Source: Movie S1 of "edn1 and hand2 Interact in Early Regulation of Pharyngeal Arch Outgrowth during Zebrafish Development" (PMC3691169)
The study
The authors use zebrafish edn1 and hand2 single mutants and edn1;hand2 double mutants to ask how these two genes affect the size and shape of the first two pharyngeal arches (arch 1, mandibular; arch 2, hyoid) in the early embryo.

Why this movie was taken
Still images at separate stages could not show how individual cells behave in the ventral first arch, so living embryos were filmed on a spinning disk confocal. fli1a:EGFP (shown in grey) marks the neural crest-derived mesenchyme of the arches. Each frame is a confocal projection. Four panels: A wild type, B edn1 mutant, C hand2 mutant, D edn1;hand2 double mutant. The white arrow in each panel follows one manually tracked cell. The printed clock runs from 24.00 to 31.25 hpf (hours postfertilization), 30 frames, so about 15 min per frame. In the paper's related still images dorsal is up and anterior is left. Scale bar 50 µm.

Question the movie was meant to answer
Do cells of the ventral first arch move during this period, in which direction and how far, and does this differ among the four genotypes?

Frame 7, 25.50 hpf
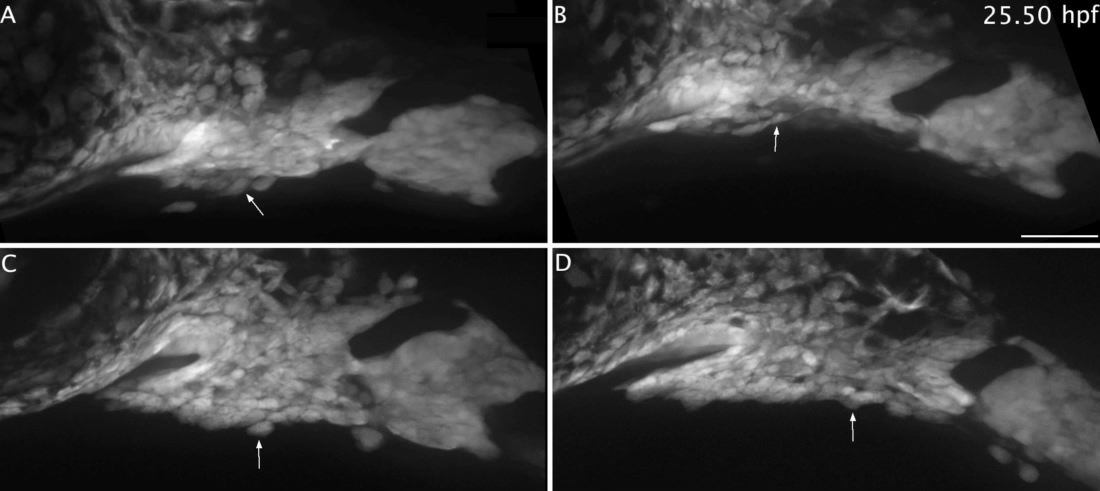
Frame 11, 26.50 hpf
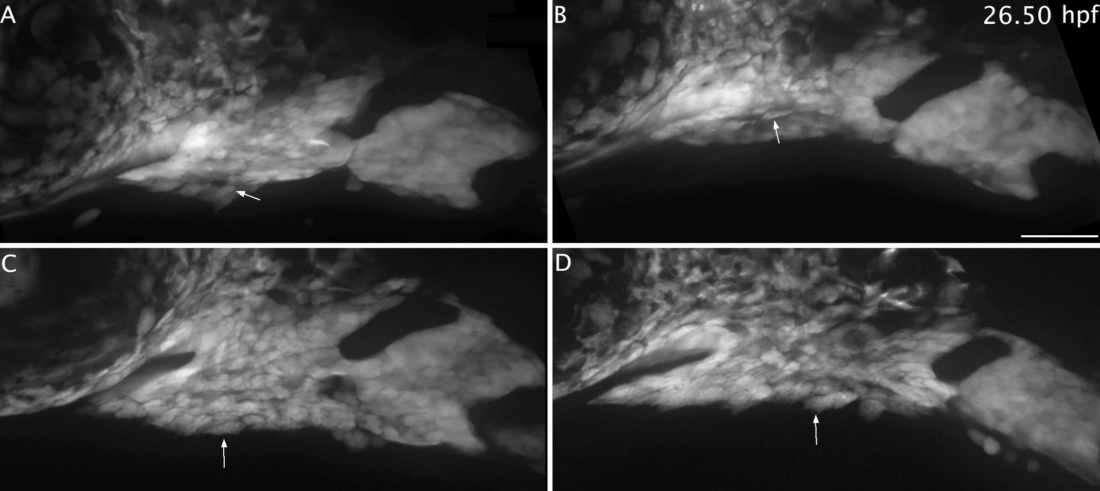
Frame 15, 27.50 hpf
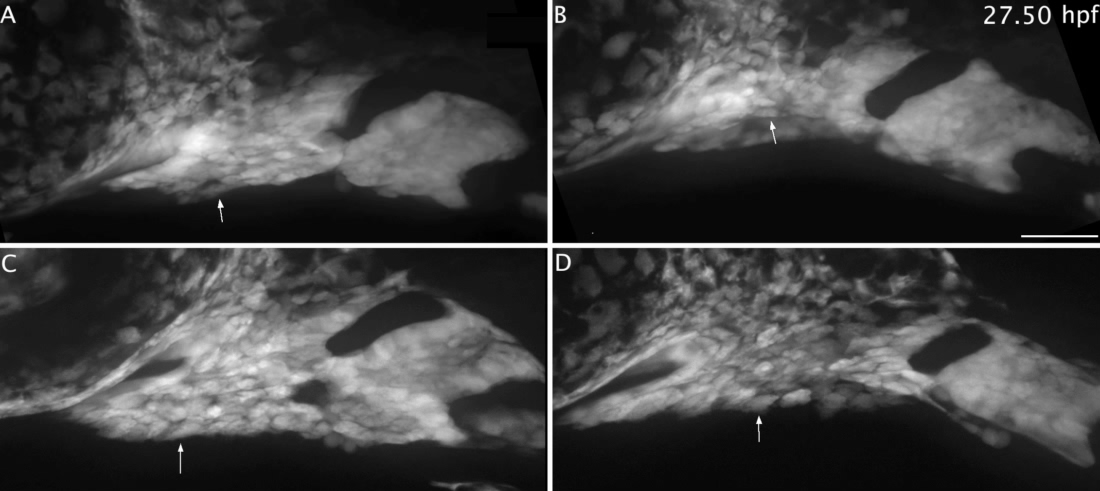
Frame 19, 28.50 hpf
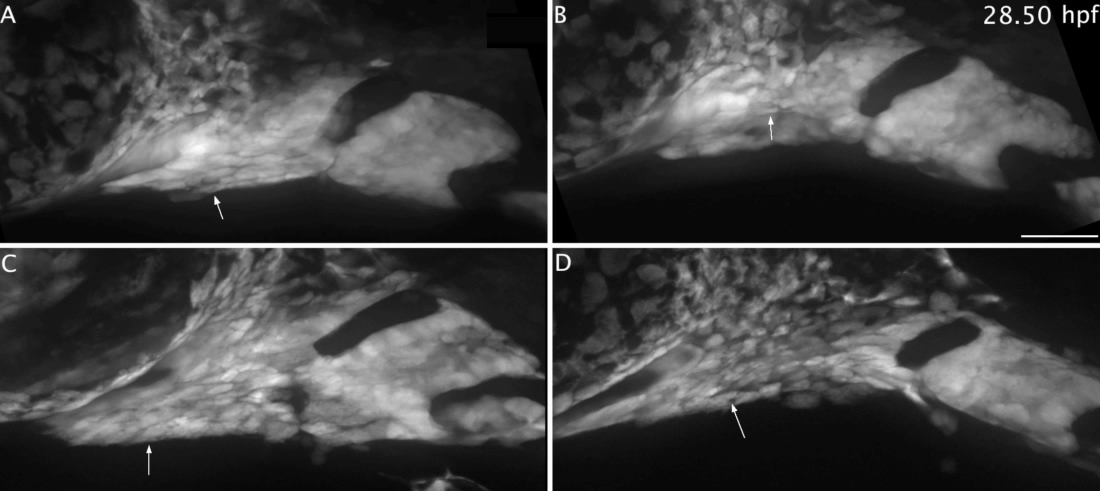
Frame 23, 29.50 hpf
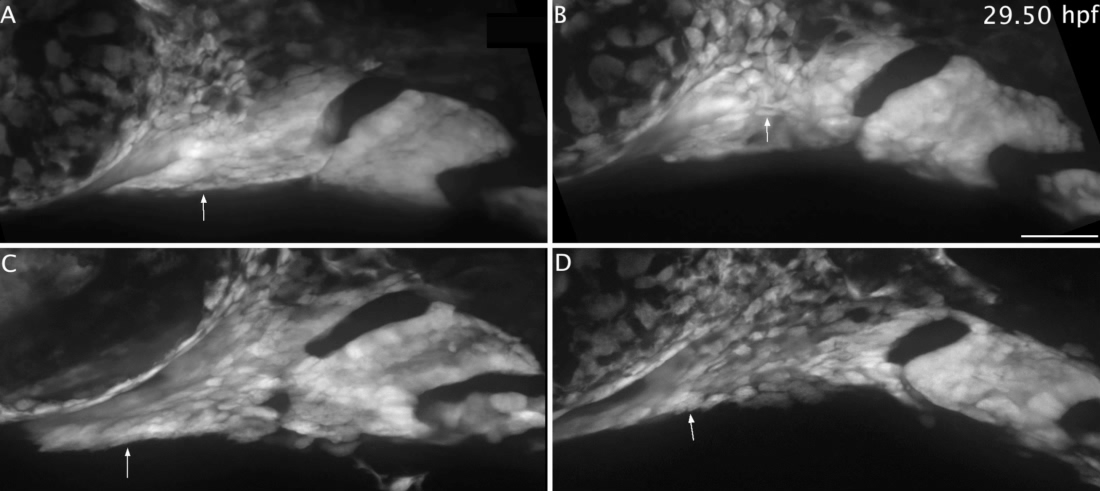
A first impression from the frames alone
Without hand2, the ventral first arch slides forward as a coherent sheet past the rest of the arch. Seen: the tracked cells travel about 130 µm (hand2) and 165 µm (double mutant), against about 50 µm in wild type. Ventral neighbours keep pace, and displacement falls off dorsally. Each mutant cell gains roughly 80 µm on its own first-arch/hyoid boundary, while the wild-type cell gains almost nothing, so embryo drift or hyoid carriage cannot explain it. Known from other work: hand2 is a transcription factor of ventral arch crest. Inference: hand2 normally holds ventral crest in place, perhaps through adhesion, matrix anchorage or limits on motility. A morphogenetic braking role is less obvious than its patterning role. Only one embryo per genotype is shown.

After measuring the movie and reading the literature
Lower-jaw cells flow farther forward without hand2
In one hand2-mutant and one edn1;hand2-mutant zebrafish embryo, cells along the underside of the first throat arch flowed forward roughly two and a half to four times as far as in one normal embryo, which is the result the movie's own paper reports.

What cannot be tested comes first. The movie holds one embryo per genotype and the paper has no second movie, so the flow has no replicate, no 3D check, and no test of where hand2 acts.

Between 24 and 31 hpf the lower first arch moves forward under the mouth in every embryo. The marked cells travel 50 µm (wild type), 28 (edn1), 129 (hand2) and 166 (double). One chosen cell per embryo is weak, so I masked the arrows and followed ventral patches from matched positions. All 12 hand2 and all 18 double patches went farther than the farthest of 35 wild-type and edn1 patches; with a smaller window it was 12 of 12 and 16 of 18. Patches overlap and are not separate cells. The double is the least secure: 9 of 18 return within 20 µm when tracked backwards, though those 9 give the same median (-113 µm).

The excess falls off dorsally. At 38 to 48 µm depth hand2 tissue is near wild type (29 versus 23 µm) and the double is still higher (40 µm). The gradients do not fit rotation, and drift would move dorsal tissue too. This is graded shear rather than a sheet sliding as a block: the double's ventral strip stretches, and wild type's is as uniform as hand2's.

The reader's 80 µm gain on the hyoid boundary needs narrowing. The boundary itself moves 93 and 84 µm in the mutants. Ventral patches pass it by 20 and 34 µm (12 of 12, 18 of 18), against 5 of 18 in wild type and 0 of 17 in edn1. The arrow cells gain 40 to 50 and about 85 µm. Shared movement with the hyoid is thus a large part of the travel.

That hand2 restrains the movement fits, and the paper's fixed embryos, 20 or more per group, support the genotype effect. It slows rather than holds, since wild type moves too. Growth is a poor main cause because the double is low in proliferation and in DV length. Adhesion, anchorage and motility are untested. An effect from outside the crest remains open: the allele lacks hand2 everywhere and hand2-null embryos fail heart-cell migration.

The source paper, PMC3691169, already reports this from the same movie: Figure 7's title, the Results, the Discussion and Figure 8B. Only the depth profile, shear and boundary-frame numbers are added, in four embryos. Real, ordinary for this paper, and low in interest as a new finding.

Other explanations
1) Drift, rotation or tilt: against, dorsal tissue moves 9-16 µm while the ventral edge exceeds 100 µm, and the gradients do not fit rotation; projection tilt could still change absolute distances. About 0.04. 2) Unmatched start positions: true of the arrow cells (the double's starts nearer the hyoid; edn1's differs too), but matched seeds still separate completely at the two larger windows and 28/30 at the smallest. About 0.03. 3) Carriage by the hyoid: explains part, since the junction moves 84-93 µm in mutants against 51 in WT; mutant seeds still pass it by 20-34 µm while most WT seeds do not. The arrow of cause between hyoid and arch 1 is not tested. As sole cause about 0.05. 4) Push from ventral growth: hand2 has more ventral phospho-H3, volume and DV length, but the double is low in proliferation and DV length and moves at least as far; it may add to the hand2 single mutant. As main cause about 0.07. 5) Effect from outside the crest: the s6 allele lacks all hand2 coding sequence and hand2-null embryos fail myocardial migration. Not excluded; about 0.3, overlapping with the main explanation. 6) Altered cell identity (Dlx domain expansion, discussed) changing motility secondarily: untested, compatible.

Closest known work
PMC3691169 (source, opened) is the nearest: same finding from the same movie. Left as new: only the measured depth profile, shear, and travel relative to the hyoid junction, in 4 embryos. PMC11634778 (opened passages): hand2 promotes heart-cell migration through pdgfra in zebrafish, opposite direction and other tissue. PMC5132343 (opened passages): the s6 deletion removes the hand2 coding region; kidney domain size, not movement. PMC6461694 (opened passages): Wnt5a-guided intercalation shapes the mouse mandibular arch; no Hand2 passage returned. PMC4109847 (opened, search terms not matched): Wnt, Bmp, Edn1 in arch patterning. PMC4916603 (abstract only): Hand2 specifies lower-jaw identity in mouse.

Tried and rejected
Median flow without arrow masking was replaced by masked tracks. Arrow detection failed in panel C at frames 16, 20, 29, 30. Against my reading: tracking undershoots both mutant arrow cells; seed gains over the junction (20 and 34 µm) are well below the arrow-cell gains and the reader's 80; half the double seeds fail the 20 µm return test at 23 px; 2 of 18 double seeds overlap WT at 17 px; the WT strip is as uniform as the hand2 strip. Tracks leaving the frame are dropped, which could bias the mutant field. Dropped: edn1 slower than WT (one embryo, the paper detects no difference), and shear within the hand2 hyoid (du/dy -1.05; one embryo, overlapping layers). Corrected from my first draft: shear was fitted over about 39 µm, not 60; six papers are cited, not seven; the off-diagonal terms share a sign only in the mutants. Eight searches found no other report of this arch flow; absence in an open-access abstract search is weak evidence.

